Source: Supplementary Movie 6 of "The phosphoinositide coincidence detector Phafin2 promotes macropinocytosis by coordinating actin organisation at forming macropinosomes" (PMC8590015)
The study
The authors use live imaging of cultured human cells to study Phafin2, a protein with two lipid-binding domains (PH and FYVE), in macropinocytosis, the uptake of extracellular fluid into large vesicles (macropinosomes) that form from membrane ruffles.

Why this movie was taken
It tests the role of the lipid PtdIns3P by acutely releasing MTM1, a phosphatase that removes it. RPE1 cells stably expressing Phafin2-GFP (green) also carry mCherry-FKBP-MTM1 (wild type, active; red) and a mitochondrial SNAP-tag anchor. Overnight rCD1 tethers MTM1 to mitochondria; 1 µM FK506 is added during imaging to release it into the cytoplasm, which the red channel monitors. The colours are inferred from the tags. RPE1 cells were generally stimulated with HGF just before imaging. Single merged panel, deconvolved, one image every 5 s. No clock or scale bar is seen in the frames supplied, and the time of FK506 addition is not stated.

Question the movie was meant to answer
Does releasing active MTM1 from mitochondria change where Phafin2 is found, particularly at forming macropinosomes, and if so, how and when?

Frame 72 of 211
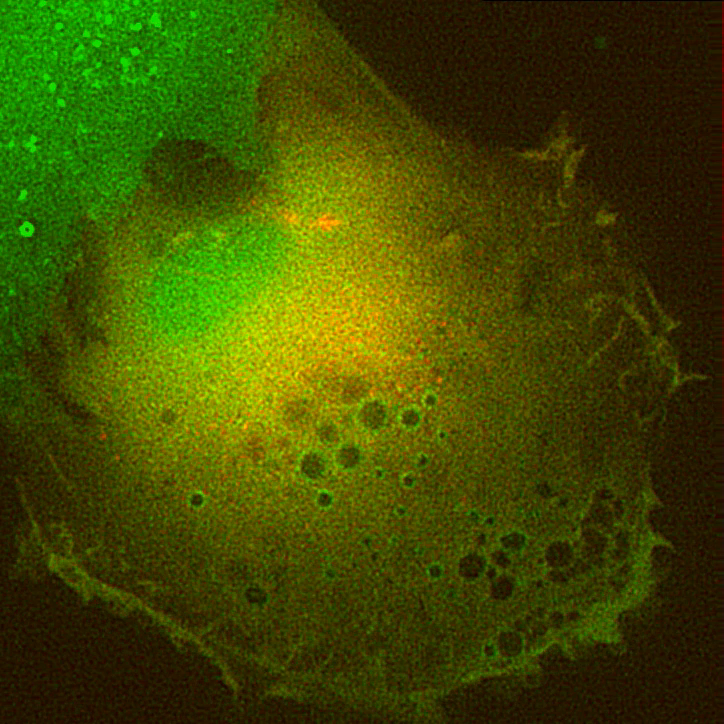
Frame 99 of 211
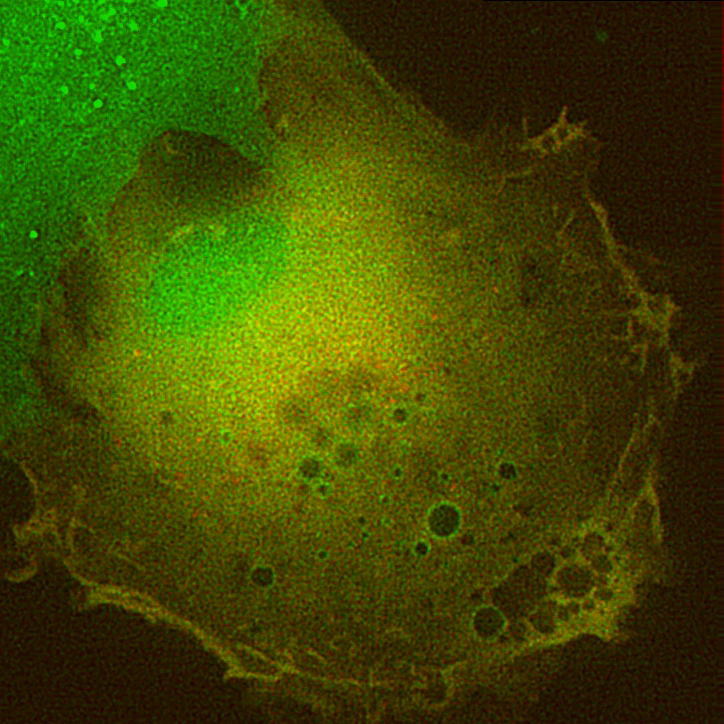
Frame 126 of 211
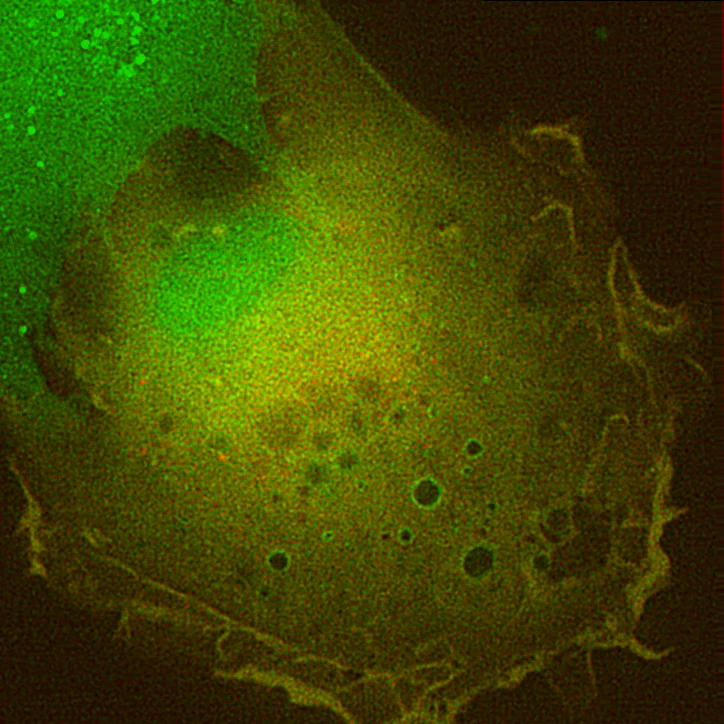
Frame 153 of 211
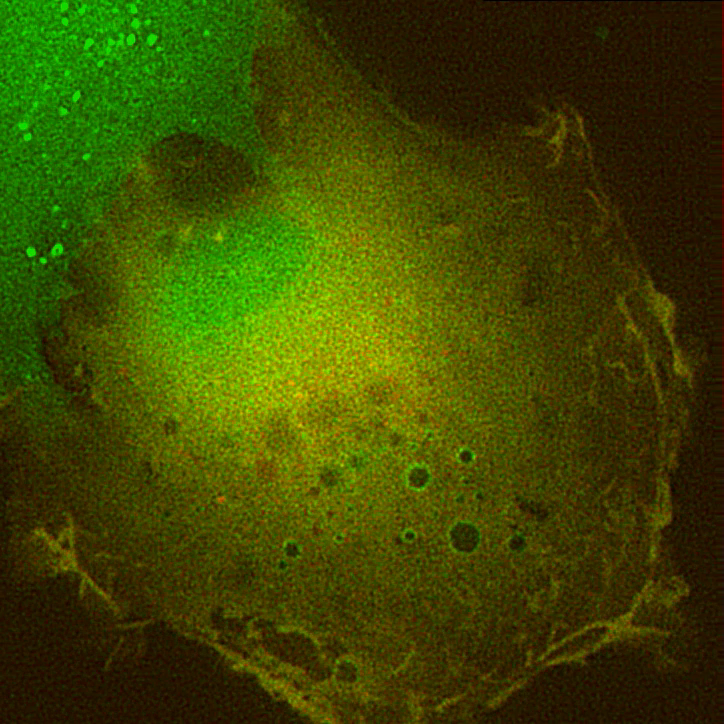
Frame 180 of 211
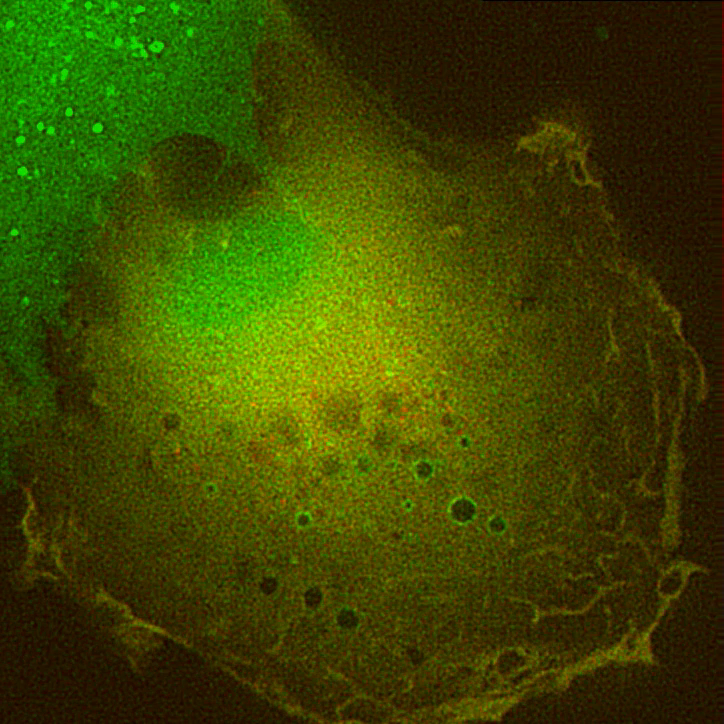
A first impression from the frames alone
One macropinosome loses its Phafin2 ring and regains it while MTM1 stays released. Seen: the vacuole carries a ring around frame 99, is nearly bare by about frames 115-126 with a sharp dark lumen of similar size, then has a continuous ring again by frames 139-153. Known from the authors' work: Phafin2 normally visits macropinosomes twice, early after scission and later at an endosome-like stage. Inference: the two-stage programme may still run with the phosphatase free, only stretched in time, which would mean MTM1 delays PtdIns3P build-up rather than abolishing the maturation switch. An alternative is MTM1 briefly outpacing Vps34.

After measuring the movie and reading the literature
A swallowed droplet loses and regains its coat
In one cell flooded with an enzyme that removes a lipid Phafin2 binds, one newly swallowed fluid droplet lost most of its Phafin2 coat and regained it about two minutes later, much as a droplet did in a cell carrying the dead enzyme, so there is no sign here that the gap was stretched.

Tests that failed or could not be run come first. The claim that the interval is stretched needs gap times with active and inactive MTM1. I could measure one vacuole of each: about 130 s to half recovery here and about 125 s to more than half of peak with inactive MTM1 in Movie 7. That gives no support for stretching. The claim that the return reflects Vps34 and a Rab5/EEA1 switch needs markers the movie lacks.

The observation is sound for one vacuole in one cell, and 1 of 22 tracks after FK506. Comparing green ring with red cytosolic MTM1, which controls for thickness and deconvolution halo, the index was 0.33 in frames 95-104, 0.14 in 109-124, 0.28 in 133-156 and 0.59 at the end; empty circles gave 0.006, SD 0.045. A neighbour held 0.41-0.47. MTM1 had left mitochondria by about frame 73.

The behaviour is mostly ordinary. The source paper shows a first coat, a trough and a second coat in untreated cells (Fig. 1, S1), as does one event in Movie 3. What is left is that a late coat can form with active MTM1 free: 6 of 11 initially bare tracks gained one and 5 did not; at least one of the 6 merged with a ringed neighbour. Fig. 3n already implies an incomplete block, with about 30% of events localised under overexpression. The authors' statement about acute release concerns forming macropinosomes, and three late vacuoles had no obvious green-specific ring while still clustered at the ruffle, so the movie does not contradict it. Two PtdIns3P waves shaped by kinases and MTM-1 are known on worm phagosomes.

Several measurements oppose a simple reading. Three central vacuoles ringed at frame 62 faded and had not recovered by 116-125. The first ring lasted about 185 s, against a published 20-110 s, and the vacuole merged with a small ringed vesicle at frames 85-86, which first-visit vacuoles reportedly do not do. It may have been stripped from an early second stage. Its radius grew from 14.0 to 15.7 pixels as the ring faded, so fusion may have diluted the coat by about a fifth. In Movie 5 a ring may dim and return with Vps34 blocked, though identity is uncertain. Coat gain was nominally slower after release, in unmatched tracks.

Seen: loss and return on one vacuole. Inferred: an incompletely blocked two-visit programme. Untested: cause, lipid, delay.

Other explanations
1) B was already in the second visit, was stripped by MTM1 and recoated (about 25%). For: long ring, round shape, merger at 85-86; central vacuoles do lose rings after release. Against: B's loss comes about 150 s after release is complete and ringed neighbour A does not dip. 2) Dilution by fusion with a bare neighbour (about 10% as main cause). For: bare neighbours vanish beside B at 105-106 and edge radius grows from 14.0 to 15.7 px. Against: 26% more area would cut density only to about 0.79; the index fell to about 0.42. 3) Change of optical section or local background (about 5%). For: no z-stack; local background rises from about 55 to 67. Against: absolute green excess halves, the lumen stays dark, red and A are steady. A tracking swap is unlikely: frame-by-frame strips and an independent tracker agree.

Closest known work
Nearest: PMC8590015 (source, opened): the same loss and regain of Phafin2 on untreated macropinosomes; left as new is only one such cycle, and late coats on some vacuoles, while active MTM1 is free. PMC3260314 (opened, passages): two PtdIns3P waves on C. elegans phagosomes, PIKI-1 and VPS-34 opposed by MTM-1; same logic, different organelle, organism and probe. PMC8325962 (opened, passages): confirms biphasic Phafin2 and its displacement by SAR405; MTM1 not treated in the passages returned. PMC8946653: abstract in search only.

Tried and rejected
First automatic track discarded for misplaced seeds, redone in checks. A's track after about frame 167 has its radius near the limit and was not used. Speed of coat gain: steepest 20-frame green rise per 100 frames, median 1.34 in 10 tracks before FK506 and 0.65 in 22 after; largest 3.4 and 1.72. This leans towards slower coating after release, but the tracks mix gainers and losers, are not matched for size, position or age, and were not tested statistically, so it is not used as evidence of delay. Literature searches for recovery after acute MTM1 found no closer paper. Cannot be run on this file: PtdIns3P, Rab5 or EEA1 markers, z-stacks, more cells.

